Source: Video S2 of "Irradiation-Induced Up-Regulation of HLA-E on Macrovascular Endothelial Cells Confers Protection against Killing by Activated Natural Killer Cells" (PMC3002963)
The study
The authors compare primary and immortalized human endothelial cells for surface ligands that activate or inhibit NK cells, before and after irradiation, and test how resting and activated NK cells interact with them in culture.

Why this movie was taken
It is one of three co-culture films; Video S1 uses resting NK cells, Videos S2 and S3 use activated ones. Here HMECs (immortalized human dermal microvascular endothelial cells, not irradiated) were seeded in a culture-insert dish overnight, then human NK cells, activated for 4 days with the Hsp70 peptide TKD plus low-dose IL-2, were added. Single panel, grey transmitted light, no fluorescent marker described, 10x objective, no scale bar. The effector to target ratio is 10:1 in the caption but 5:1 in the methods. The text states 6 h at 20 s intervals, but the printed clock runs from 0 to about 7 h 50 min over 472 frames, about 1 min per frame.

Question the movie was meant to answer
How do activated NK cells and HMECs behave, and does either population change, during co-culture?

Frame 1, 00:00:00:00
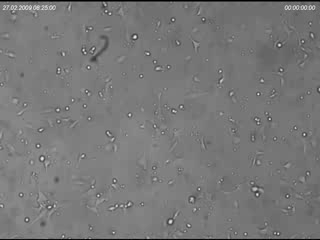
Two human cell populations share this dish. The HMECs, endothelial cells that normally line small dermal vessels, have had a night to attach: many lie flat, thin and low in contrast, as spindles or branched shapes anchored through adhesions to the substrate. They are scattered, without the continuous junctions of a confluent monolayer, so most of their surface is open to contact. The small, round, refractile cells are most likely the NK cells, still compact and weakly attached.

An NK cell normally crawls over a target and weighs inhibitory signals, chiefly from HLA class I, against activating ones such as NKG2D ligands. If activation wins, it forms a synapse and releases perforin and granzymes. Pre-treatment with TKD and IL-2 is known to raise NK cytotoxicity, particularly against cells displaying membrane Hsp70. The film asks whether such primed cells tolerate or attack unirradiated endothelium.

At clock zero, many HMECs are still spread, and some round cells already sit against them, but a single frame cannot separate binding from chance settling. A few larger, bright round cells could be dividing, poorly attached or dying HMECs. Round cells do not obviously outnumber spread ones tenfold, though without a label identities remain provisional.

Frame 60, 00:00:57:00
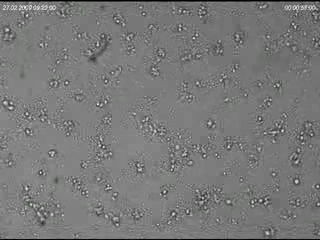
The activated NK cells have reached the endothelium in force and gathered into clusters. Small refractile cells roughly double in number within the first 8 min and level off by about 12 min, far faster than division allows, so they were settling from suspension. Some of the round cells present at clock zero may therefore have been HMECs.

From about 20 min the scattered NK cells drew together, leaving emptier ground between the groups. Several clusters sit where HMECs were spread, notably over the branched group at lower left, which suggests binding to targets, probably through LFA-1 and ICAM-1. IL-2-activated NK cells also stick to each other, so some clusters may be homotypic.

Spindle-shaped HMECs, still recognisable at 8 min and in that branched group at 20 min, are now hard to find. They may be rounding up or detaching under attack: against other adherent cells, NK granules kill rapidly after one prolonged contact and Fas ligand kills more slowly (PMC5216932). Overlying NK cells and compression could also hide such thin cells. Death is not yet demonstrated.

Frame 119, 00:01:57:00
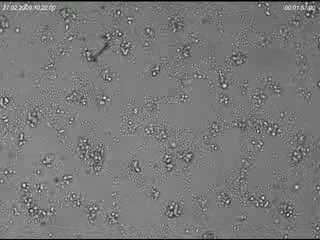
The NK cells keep moving, and their loose groups condense into fewer, more compact aggregates. In the lower left half, neighbouring groups approach each other from about 1 h 40 min and by 1 h 57 min form one large cluster, while the ground around it empties. Active crawling plus sticky integrin contacts, probably LFA-1 binding ICAM-1 on either cell type, would produce this coarsening.

The clusters differ in mobility. The group over the former branched HMECs at lower left stays in place, though it looks looser at the end, consistent with an anchored target beneath. A clump near the bottom centre, in contrast, shifts several cell widths toward the lower edge, so it cannot be held by a firmly spread HMEC. It may be homotypic, or carry an HMEC that has lost its adhesions.

Recognisable spread HMECs do not reappear in the cleared ground, which makes simple covering by NK cells a weaker explanation. Rounding or detachment looks more likely, but compression could still hide thin cells, and no lysis is resolved.

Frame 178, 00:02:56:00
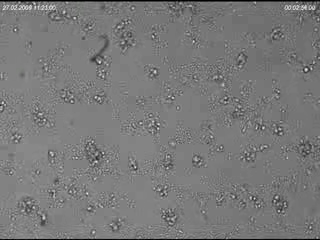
The NK cells are still rearranging, and cohesion now shapes whole groups. The lower-left arc over the former branched HMECs draws into a rounded aggregate by about 2 h 17 min and largely keeps that form. Its looser look in my last note was therefore temporary. NK cells pulling on one another could round it up, as could a trapped HMEC retracting as its adhesions fail.

Near the centre, two neighbouring groups mingle from about 2 h 27 min and become one main cluster by 2 h 56 min. Coarsening is not one-way, since the chain at right breaks into smaller groups, so at least some contacts remain reversible.

Two bottom-centre clumps behave differently. The one that drifted to the lower edge comes partly back into view from about 2 h 12 min, then leaves again by about 2 h 50 min, while its neighbour holds its place throughout. A firmer grip on the dish or on an HMEC could explain that stillness, but neither is seen. The large left cluster also stays put and darkens at its core, probably from stacked cells or an enclosed target. No spread HMEC clearly reappears, but killing is still unresolved.

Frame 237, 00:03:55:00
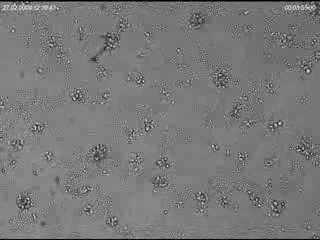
The NK cells keep gathering into tighter aggregates, now at several separate sites. Just right of the upper centre, loosely scattered cells draw into a small group by about 3 h 25 min and a dense cluster by 3 h 55 min. The large left cluster rounds up by about 3 h 15 min and then holds its place and shape. The lower-left one also ends more compact, so cell-cell cohesion probably now outweighs the pull of individual crawling cells. Between 3 h 21 and 3 h 22 min cells across the field turn from bright-centred to dark-rimmed together, a focus change, so newly dark cores are not evidence of stacking or death.

The bottom-centre clump that had held its place is not anchored after all: after about 3 h 22 min it travels toward the centre, apparently absorbing a smaller group, while nearby clusters stay put, which argues against bulk flow.

NK cells also cluster over one end of the dark fibre, probably debris. The fibre has not moved at all while cells rearrange around it, so the overlap may be coincidence and need not mean adhesion. Spread endothelial cells remain unrecognisable, but compact aggregates could conceal dying or surviving targets alike.

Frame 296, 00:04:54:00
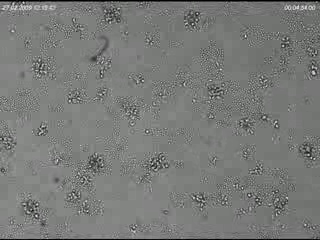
The NK cells now move and fuse as whole clusters. The bottom-centre clump reaches the group above it by about 4 h 16 min, and together they form a curved chain that rounds into one dense aggregate by 4 h 54 min. This contact-then-compaction sequence suggests that adhesion, probably LFA-1 with ICAM-1, joins groups before crawling cells pull them together. Near the centre, two more groups also become one cluster, and scattered cells at upper left condense by about 4 h 26 min.

The cluster lying over the fibre moves off its end and travels toward the top edge while the fibre neither moves nor bends. The cells may only have passed above or below it, so this says nothing about adhesion to it. Other clusters head left or downward, which fits active migration better than flow. Such travel implies that these aggregates are not firmly anchored to spread HMECs, though they could carry detached ones.

Smaller groups gather beside the large left cluster, which mostly keeps its position, but they have not clearly joined it. No spread HMEC reappears, and lysis remains unresolved.

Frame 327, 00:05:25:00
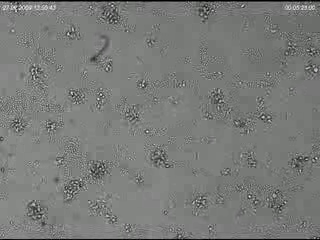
The NK aggregates are still merging, but the large ones now change mostly in shape. Below the large left cluster, two smaller groups join within about five minutes, yet their product stays elongated to 5 h 25 min. NK-NK adhesion therefore seems to form faster than the cells can rearrange into a rounded mass. This aggregate sits close to the large cluster without joining it. A third group nearby also stays separate and drifts away.

The lower-left aggregate rounds up, while the central one made by the last fusion stays together and becomes more compact. Smaller clusters remain mobile: one at the left edge moves inward, mainly after about 5 h 15 min, while the right-edge cluster shifts left and down. These differing directions again favour crawling over bulk flow.

The NK cells clearly remain motile, but no spread HMEC is recognisable in the cleared ground. Whether the clusters contain dead or living targets cannot be told.

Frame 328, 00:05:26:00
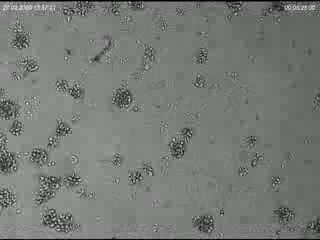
The NK aggregates did not crawl to their new places. The elapsed clock advances one minute, but the date-time stamp jumps about seven, from 13:50 to 13:57, so recording was probably interrupted. Even seven minutes is far too short for crawling: over the preceding seven minutes the aggregate pattern stayed mostly recognisable, whereas here almost none of it survives. The changed lighting gradient and cell contrast also indicate handling or refocusing.

No single shift matches the old pattern to the new, the aggregates look larger and darker, and the right side is sparser. Most likely another area of the dish is now in view; if medium swept the same clusters along instead, their NK-NK adhesion outlasted their grip on the substrate. Either way, cluster identity cannot be followed across this break, and the new contacts are not evidence of fusion.

The fibre shifts only slightly while every cell pattern changes, so it probably lies in the optical path rather than the culture, and NK cells near it were not attached to it. No spread HMEC is recognisable on the open ground, but killing remains unproven.

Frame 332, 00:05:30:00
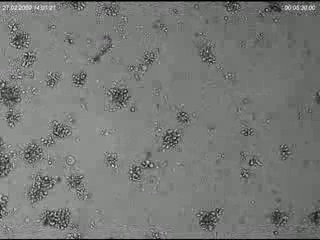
The NK aggregates now in view are loosening some contacts and forming others. Two touching pairs, one near the centre and one at upper left, separate within the first minute. How long they had been in contact is unknown, since recording had just resumed, but their parting shows that touching is not fusion.

Elsewhere, adhesion gains ground: at upper right, two groups come together into one elongated cluster over about two minutes, and the stretched aggregate at the bottom left draws into a more compact one.

Isolated single cells in different parts of the field slide left together while the fibre stays still, so the dish itself is drifting and only motion relative to those cells counts. By that measure one cluster at right travels several cell widths upward while its neighbours shift little. The fastest displacements, in the first minute, may be residual medium movement or clusters resettling; the slower later ones could include crawling. Cohesion within most groups survives, so the NK cells remain adhesive. No spread HMEC is recognisable, and no lysis is resolved.

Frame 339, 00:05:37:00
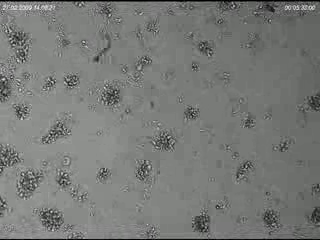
The NK aggregates are forming stable contacts, and small groups are absorbed within minutes. In the upper left corner, two neighbours join end to end by about 5 h 33 min and stay joined, while the upper-left pair that parted earlier, lying lower, remains two clusters. Below the centre, two adjacent groups become one compact cluster by about 5 h 36 min, and a pair at right forms an elongated one. At left, a small group between two clusters joins one, while the other moves away and joins the mass at the left edge. Contacts that last and then compact fit integrin adhesion followed by active cell rearrangement.

Movement is harder to read. Isolated single cells and many clusters share the same slow leftward shift, about one small-cell diameter over these minutes, so the dish is still drifting, and only motion relative to neighbours can suggest crawling; one cluster near the centre moves the opposite way. The fibre stays put, again suggesting that it lies outside the culture plane.

No spread HMEC is recognisable, and target death remains unresolved.

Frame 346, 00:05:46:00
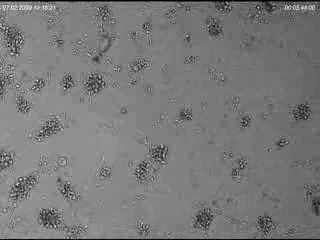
The NK aggregates keep cohering, but contact, fusion and rounding now appear as separable steps. At lower left, a cluster and the loose cells trailing from it join within about three minutes, then stay elongated, so adhesion again outpaces rearrangement. Near the centre, one aggregate travels down several cell widths while its neighbour stays nearly still, and they now touch without having merged. That unequal movement suggests crawling better than shared drift.

Other aggregates round up as they travel, notably one at upper right moving upward and the large one left of centre moving left, which sheds its ragged fringe. Contacts can still fail: the elongated cluster at right, which I described as formed from a pair, has narrowed into two lobes.

One large round cell with a clear rim, at lower left, stands apart from the aggregates. It may be a rounded HMEC, alive or dying, but only small cells lie near it and no lysis is seen. No spread HMEC is recognisable.

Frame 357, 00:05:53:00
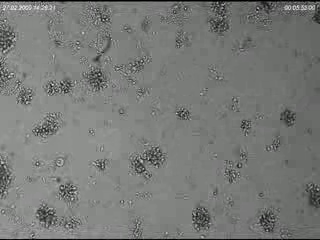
The NK aggregates are still fusing, and some earlier fusions now finish rounding. At the left edge, two large groups become one mass within about two minutes, which then shifts partly out of view and elongates. The lower-left cluster that had taken in its trailing cells, and then stayed elongated, draws into a compact rosette over several minutes. This supports fast integrin adhesion followed by slower rearrangement, probably driven by actomyosin and crawling cells.

At upper left, the pair that parted just after recording resumed comes back together: the smaller group closes on its neighbour and touches it only in the last few minutes, so a lost contact can be remade. The central pair keeps its contact but still shows two lobes. At right, the two-lobed cluster loosens into an open ring by about 5 h 51 min, then its lower part regathers apart from the upper.

The large rimmed cell stays intact and moves only as the drifting dish does, in step with isolated single cells elsewhere, while clusters travel past. It may thus be a rounded HMEC still resting on or attached to the dish. No cluster engages it, and no lysis is seen; its outline alone cannot show that it is alive.

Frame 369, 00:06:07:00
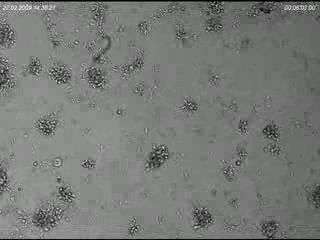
The NK aggregates are completing several fusions, and delayed contacts now prove productive. The central pair, which touched for several minutes while keeping two lobes, becomes one elongated mass by about 5 h 59 min, then turns and compacts into a single oval by 6 h 07 min. At upper left, another two-lobed pair joins within a few minutes and rounds up more slowly. At lower left, a large cluster takes in its looser neighbour by about 6 h 01 min. Adhesion first, rearrangement later remains the best reading, probably through integrin contacts followed by actomyosin-driven crawling and tension.

Proximity alone is not enough, since a small group beside the left-edge mass moves up past it and stays separate. At right, one cluster descends against a looser group, but they have not merged.

The large rimmed cell keeps its outline, with no aggregate engaging it. Its internal mark is too coarse to show whether it is viable. No spread HMEC is recognisable, so target killing remains unproven.

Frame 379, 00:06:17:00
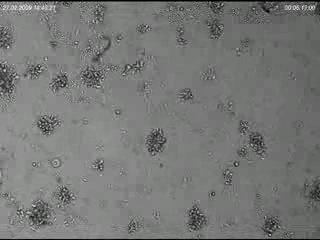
The NK aggregates now show that a fused cluster can turn as one body while smaller groups keep joining. The central oval completes roughly half a turn in ten minutes, its long axis tipping steadily in one direction through horizontal and back to upright as it moves upward. NK-NK adhesion therefore holds the mass together better than anything holds it down. Unequal traction by crawling cells could produce the turn, though local medium movement is possible. Either way, a firmly spread HMEC beneath it is unlikely.

At right, the cluster that had only touched its looser neighbour absorbs it by about 6 h 13 min, then travels left and down as an oval. Nearby, a small group moves up into another and compacts with it by 6 h 17 min, while a single dark-rimmed cell beside them hardly moves, which favours active migration over shared drift.

The large rimmed cell remains intact and unengaged. No spread HMEC is recognisable, and no lysis is resolved.

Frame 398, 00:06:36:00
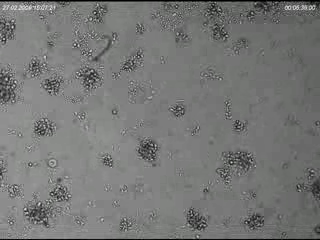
The NK aggregate at right is recruiting neighbours. The oval cluster moves down and left, joins the small group beside it by about 6 h 30 min, and spreads into an arch around the dark-rimmed single cell I noted earlier. By 6 h 36 min that cell lies against or within the aggregate's lower margin, and another small group has closed in beneath. The rimmed cell shifts only slightly, much like isolated cells elsewhere, so the aggregate came to it. It could be a rounded HMEC now contacted by NK cells, but its small size also fits a lymphocyte, and no blebbing or lysis is resolved.

Recruitment is selective or depends on chance contact: the small group just above the oval is left behind and stays separate.

The central aggregate keeps changing orientation and ends rounder, but now drifts downward, so neither its course nor its turning is fixed. The large rimmed cell at lower left stays intact and unengaged. No spread HMEC is recognisable.

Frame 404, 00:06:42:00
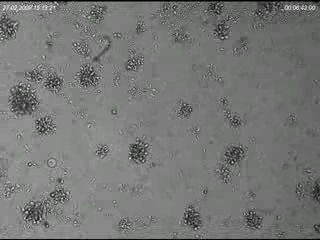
The NK cells in the left-edge mass now travel as one cohesive body. The mass moves right and down by several cell widths and comes fully into view as a dense, rounded aggregate. It is the upper of the two masses that had hugged that edge, not the one seen fusing and elongating lower down, which had already left view. The cluster just below it barely shifts, so coordinated crawling explains this better than shared drift, though local medium movement remains possible. A firm anchor to spread HMECs is unlikely.

At right, the arch's NK cells pull in within about three minutes, turning and compacting into a rounder upper lobe with the small group still attached below. Recruitment is again faster than full rounding. Just above, the small group left behind earlier links with the narrow chain beside it by about 6 h 38 min and stretches rather than rounding up.

The dark-rimmed cell can no longer be followed with confidence within the compacting aggregate, so its fate is unknown. The large rimmed cell remains intact and unengaged, and killing is unproven.

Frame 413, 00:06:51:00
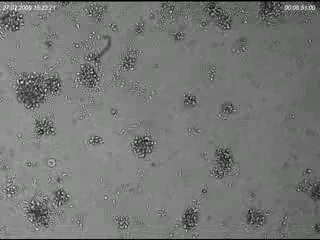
The NK cells in the large left aggregate now recruit one neighbour and reach a second. The nearer small group forms a lobe on the mass by about 6 h 47 min and blends into its upper side over the next few minutes. The mass, now shifting up and right, then touches the second group, which has hardly moved and still shows as a distinct lobe at 6 h 51 min, so this is contact and not yet recruitment. Such unequal movement argues against shared drift, and growth itself probably helps, since a wider mass meets more neighbours.

Earlier joins are also maturing. The lobes of the former arch at right draw into one elongated body, and the linked chain above it, which had stretched, compacts into a small cluster by the end. The delay again fits integrin adhesion followed by slower crawling and contraction, though the molecules are not seen.

The large rimmed cell stays intact and unengaged. No spread HMEC is recognisable, and targets inside aggregates cannot be assessed.

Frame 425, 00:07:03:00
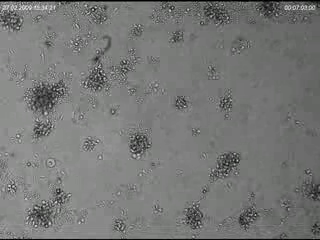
The NK cells in the large left aggregate lose and then regain a neighbour. The second group's bridge to the mass thins by about 6 h 55 min, and a gap opens by 6 h 57 min. The mass itself moves left while the smaller group barely shifts, then reverses and touches it again by about 6 h 59 min. By 7 h 03 min the group is a broadly joined lobe. Young adhesions probably yielded to the pull of the moving mass, and renewed contact gave them another chance to strengthen. Unequal movement and reversal favour crawling, though local medium movement cannot be excluded.

Near the fibre, an aggregate elongates toward the fibre's tip by about 7 h 01 min, then begins drawing in. At right, the former arch stays one elongated body while tilting, so its contacts hold for now.

The large rimmed cell remains intact and unengaged, no spread HMEC is recognisable, and killing is unproven.

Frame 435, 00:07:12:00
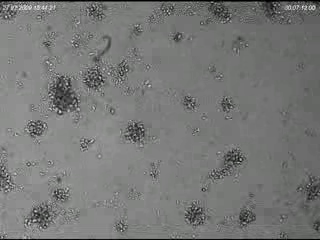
The large rimmed cell at lower left has lost its outline abruptly. Its broad rim is sharp at 7 h 04 min and gone one minute later, leaving a small round body in the same place that then grows fainter. The small isolated cell beside it stays sharp and unmoved, so a focus change is unlikely, and the rim never returns within these minutes. Sudden loss of the outer boundary around a persisting inner body is what rupture of a swollen, dying cell would look like, possibly a rounded HMEC, but no dye reports membrane failure. No aggregate touched it while it was in view, so NK killing at that moment is not supported; earlier injury is possible.

The NK cells of the large left aggregate fully absorb the lobe that had parted and rejoined. Its boundary fades by about 7 h 08 min, and the mass becomes one upright oval that moves several cell widths to the right. The group below moves slightly the other way and rounds up, so a gap opens between them, which fits crawling better than shared drift.

Near the fibre, the elongated aggregate draws back into a rounded cluster. At right, the former arch thins into a round upper lobe with a narrow tail, so even older contacts can stretch.

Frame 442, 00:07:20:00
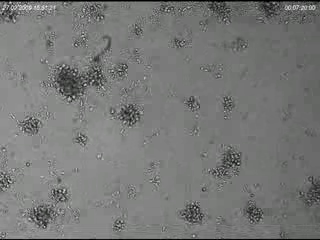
The NK cells of the large left aggregate now reach the rounded cluster below the fibre. As the mass travels up and to the right by several cell widths, the gap narrows to almost nothing by about 7 h 17 min, and cells bridge it by 7 h 19 min. The smaller cluster barely shifts, so the large mass made the approach. They remain two lobes, and given the earlier parting, this is contact, not yet fusion. Before contact, the mass draws in from an upright oval to a broader, rounder body, consistent with continued crawling and contraction after its last merger.

The central aggregate also moves upward, while the pair to its right hardly moves. This again favours crawling over uniform drift, though local medium movement remains possible. As it leaves, a faint, thin oblique strand begins to show on the open ground just behind it. This could be a stretched cell process, a thin HMEC or trailing material. At right, the former arch's narrow tail shortens and thickens against its upper lobe, so the recent stretching was at least partly reversible.

The large rimmed cell's broad outline does not return, and no broadly spread HMEC is recognisable. Killing remains unproven.

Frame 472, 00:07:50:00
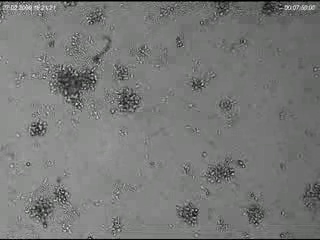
The NK cells of the large left aggregate finally fuse with the cluster below the fibre, but only after another failed attempt. Their bridge, present at about 7 h 30 min, opens to a gap by 7 h 35 min, while the smaller cluster stretches toward the fibre tip. Contact returns by 7 h 40 min, and by 7 h 50 min the two share one dense mass, drawn away from the tip. A small group from below travels up several cell widths and joins the lower edge, leaving a three-cornered body not yet rounded. Repeated contact probably lets integrin adhesion outlast the pull of crawling cells.

At right, the former arch retracts its tail and becomes a compact oval by about 7 h 30 min. At lower left, two clusters nearly touch without merging.

The thin oblique strand where the central aggregate passed, about four small-cell diameters long, stays in place to the end. It may be an elongated HMEC or a process still attached to the dish, so thin cells can persist close to the limit of visibility. The film ends with motile, cohesive NK aggregates and few, if any, recognisable spread HMECs. Loss of endothelial spreading is likely, but its extent is uncertain and whether NK cells killed HMECs remains unproven.

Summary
Activated NK cells settle, bind targets and one another through adhesion receptors, then pull contacts together by crawling and contracting. At 0:00 many HMECs were spread and anchored. Settled NK cells doubled the small-cell count by 0:08 and levelled off by about 0:12. By 0:57 they had clustered, partly over former HMEC sites, while spread HMECs became hard to find. Between 1:57 and 4:54 groups condensed and fused into compact, often mobile aggregates; a focus change at 3:22 exaggerates their dark cores.

At 5:26 the cluster pattern was replaced. The date-time stamp advances about seven minutes there against one on the elapsed clock, no single shift matches the patterns, and contrast changes, so recording probably paused and another area probably came into view. Clusters cannot be traced across it.

From 5:30 to 7:50 aggregates touched, sometimes parted, fused and slowly rounded, over a dish that drifted slowly left. The last large fusion, complete by 7:50, needed repeated contact. Coarsening was probably driven by integrin adhesion and NK motility, with some medium movement.

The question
The movie answers partly. It clearly shows the NK population changing from dispersed cells to motile, cohesive aggregates (compare 0:00, 4:54 and 7:50). In the companion film with resting NK cells (Video S1), clusters stay several times smaller at matched times, so strong coarsening goes with activation, although that film was made on another day with fewer cells in view. Elsewhere, IL-2-activated NK cells also form more and stronger target contacts than resting ones (PMC3945532).

The HMECs apparently change too: most spread cells of 0:00 are unrecognisable by 0:57, and only one thin strand shows on open ground late. Rounding and detachment is the best reading, and NK attack a plausible cause. Yet the loss may be overestimated: in Video S3, at 20x with activated NK cells, some spread HMECs remain visible to the end, past 2 h 30 min. Killing by NK cells is not demonstrated: neither population is labelled, aggregates hide their contents, compression can erase thin cells, and there is no film of HMECs alone.

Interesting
1. NK aggregates grow by merging while travelling, and one turned as a unit (6:07–6:17). They may be largely homotypic, perhaps carrying detached HMECs. Coarsening is certain; composition is not. Label both populations, film activated NK cells alone, and block LFA-1 or ICAM-1.

2. NK contacts form quickly, sometimes fail, and round up slowly. One upper-left pair parted at 5:27, touched again near 5:53 and fused by about 6:01; the left aggregate parted from and then absorbed one neighbour (6:51–7:12), and another after a second break (7:20–7:50). Adhesions may strengthen with time against crawling tension. I am fairly sure of the sequence, unsure of the mechanism. Image LFA-1 and actin, with and without myosin inhibition, under still medium.

3. One large rimmed cell, unengaged by any aggregate while in view, lost its outline between 7:04 and 7:05 and left a small round body, while an isolated neighbour stayed sharp. Rupture of a swollen, dying cell fits better than defocus, but whether it was an HMEC, and what injured it, is unknown. Use labelled HMECs, a membrane-permeability dye and a caspase reporter, with perforin and Fas ligand inhibition and HMEC-only controls.

